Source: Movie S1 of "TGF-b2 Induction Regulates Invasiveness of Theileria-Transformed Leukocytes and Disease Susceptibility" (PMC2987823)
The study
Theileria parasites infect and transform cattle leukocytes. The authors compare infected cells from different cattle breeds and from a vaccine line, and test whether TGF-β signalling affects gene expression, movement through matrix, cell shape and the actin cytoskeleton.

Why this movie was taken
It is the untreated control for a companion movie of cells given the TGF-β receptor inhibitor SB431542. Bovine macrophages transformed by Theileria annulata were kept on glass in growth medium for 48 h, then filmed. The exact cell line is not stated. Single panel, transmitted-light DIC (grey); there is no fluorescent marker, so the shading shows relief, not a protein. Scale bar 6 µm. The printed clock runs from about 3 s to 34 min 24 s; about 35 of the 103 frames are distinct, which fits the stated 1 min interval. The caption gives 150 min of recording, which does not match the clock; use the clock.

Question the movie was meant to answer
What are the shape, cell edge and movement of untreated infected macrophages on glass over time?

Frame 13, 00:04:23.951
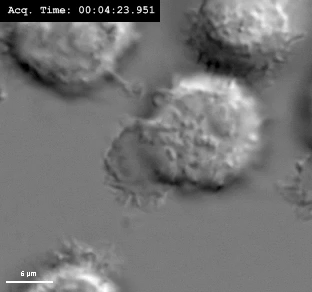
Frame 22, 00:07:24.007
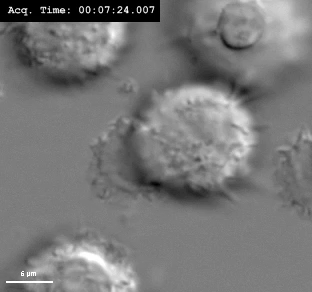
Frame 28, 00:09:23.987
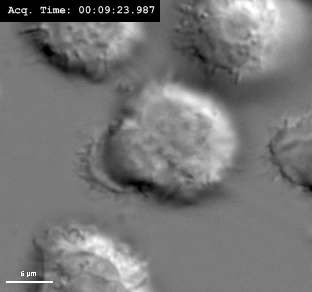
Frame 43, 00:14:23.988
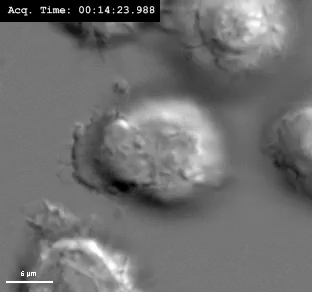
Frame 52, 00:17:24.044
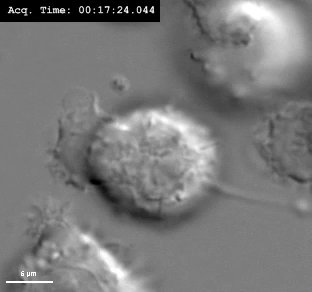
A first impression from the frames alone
Swelling recurs every five images, may extend to a seventh episode at 32:24, and could be a faster oscillation aliased by one-minute sampling. Seen: the cell turns from spiky or folded to a large blurred bulge at 2:24, 7:24, 12:24, 17:24, 22:24 and 27:24. At 32:24 it is again broad and blurred, with a pointed process like the one at 27:24, although it was already smooth at 30:24 to 31:24, so this last episode is less clean. Return passes through folds, then a skirted dome. Inference: sampling at 60 s cannot tell a true 5 min cycle from a period near 50 s or 75 s, because both alias to 5 min. Established: rounded cells with a contractile cortex can oscillate or bleb on a scale of about a minute. The regular spacing could therefore report a fast actomyosin oscillator. An instrument cycle every fifth image is the main rival.

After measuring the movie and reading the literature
One parasite-transformed macrophage balloons about every five minutes
In one of five parasite-transformed cattle immune cells in view, the cell swelled into a smooth balloon and wrinkled back again in every fifth one-minute picture, six times clearly and a seventh time less so; no faster film exists to prove that five minutes is the true period.

What is missing comes first. No fast imaging, acquisition metadata, drug treatment of such a cell or uninfected control exists in these files, so the true period, the mechanism and any role of the parasite are untested.

What is seen concerns one of five cells in Movie S1. At the upper right, a rough cell becomes a broad smooth bulge carrying a small ringed cap; folds then cover the bulge and the cell roughens again. By eye this happens at 2, 7, 12, 17, 22 and 27 min, six of six expected times, and less cleanly at 32.

Measurement supports recurrence and softens strict regularity. Texture has a best period of 4.95-5.05 images, about half the variance, with shuffle p of 0.003 or less. Smooth bright area peaks in six of seven slots but misses 22 min; its periodogram is significant only at the widest threshold and at the strictest prefers 2.5 images. Late cycles are less abrupt, with smooth areas already at 26 and at 30-31 min.

A refocus every fifth image is unlikely: debris, background and fixed boxes on other cells lack the rhythm. One hand-placed moving box on the central cell was marginal, p=0.055. The file does not loop.

The first reader is right that frequency alone cannot separate 300 s from 50 s or 75 s. Accumulated timing error can help. With 10% jitter, near-five spacing survives in 92% of simulated 300 s clocks, 28% at 75 s and 10% at 50 s; with 5% jitter they barely differ. The order, bulge then folds, is that of blebs; a 75 s alias would run backwards. I put a true period near five minutes at 66%, an aliased faster cycle at 18%, and irregular blebbing at 11%.

A giant-bleb cycle driven by the cortex is the best reading, but inferred. The paper reports blebs of 30-120 s that need Rho kinase, and plots trains of small blebs in Matrigel. It uses this movie for lamellipodia.

None of three other movies shows the swelling, but S2 was judged by eye and S3 and S4 are in collagen. No TGF-beta effect follows. The right-hand cell made one similar bulge and was otherwise flat at 7 and 17.

Related behaviour is known: contractions after microtubule loss, cortical waves of 80-150 s, irregular minute-scale shape changes and saltatory movement of these macrophages. This is a new case of a known kind, in one cell.

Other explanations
1. Faster oscillator aliased (first reader's idea), 18%. For: cited pulsed contractions have periods of 60-200 s and blebs here last 30-120 s. Against: needs low jitter over 24-36 cycles; the 75 s version reverses bleb order. 50 s is not excluded.
2. Irregular giant blebbing, 11%. For: one cell, weak 22 and 32 min events in the area measure, threshold-dependent periodogram, pattern chosen by eye. Against: texture shuffle p at most 0.003 in four overlapping boxes.
3. Refocus or stage event every fifth image, 3%. For: even spacing; central cell moving box p=0.055. Against: debris, background and other fixed boxes lack it; outline and folds change, not only blur. Metadata not available.
4. Compression or looping, under 1%: three-frame holds and continuing movement; background noise alternates with period 2, not 5.
5. Division-related instability or early cell death, about 1%: no furrow, daughters or fragmentation seen in 34 min, but the cell is cut by the edge.

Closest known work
Nearest: PMC2987823 (source; opened in passages): Theileria-infected macrophages with ROCK-dependent blebs of 30-120 s; differs in being local and without a stated period.
PMC3782453 (opened in passages): T. annulata macrophages in Matrigel move in a saltatory way, with an F-actin ring at the constriction; differs in squeezing through matrix, with no regular swelling on glass in the passages read.
PMC2705188 (opened in passages): non-adhering cells contract for hours after microtubule loss, via RhoA; differs in needing microtubule loss, and no period in passages read. It cites Paluch 2005 and Pletjushkina 2001 on shape and cortical oscillations; neither was opened.
PMC8982894 (opened in passages): cell-autonomous periodic cortical waves of 80-150 s in mouse embryos, and a cited 60-200 s range; differs in cell type and shorter period.
PMC4275901 (opened in passages): suspended fibroblasts with slow, irregular, myosin-dependent shape changes over minutes.
Left as new: one untreated transformed macrophage whose bulge takes up most of the cell and recurs at an apparent 5 min.

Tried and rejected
Refocus or stage cycle: no clear period 5 in debris, background or fixed boxes on other cells; marginal in one moving box. Loop or splice: rejected. Minute 34 dropped from the later tests because a black top border inflates texture. Debris track is lost at several minutes, including 4, 23, 24 and 26, so those sharpness values are unreliable. First jitter simulation demanded exact five-image spacing; even the 300 s clock passed only 7% at 10% jitter, so it was replaced by a 5 +/-1 test. S3 edge spectrum peaks at 90-180 s, but its 41-frame background filter shapes that band, so no period is claimed; S4 segmentation failed. All ten searches were used; three were opened as useful beyond the two Theileria papers.

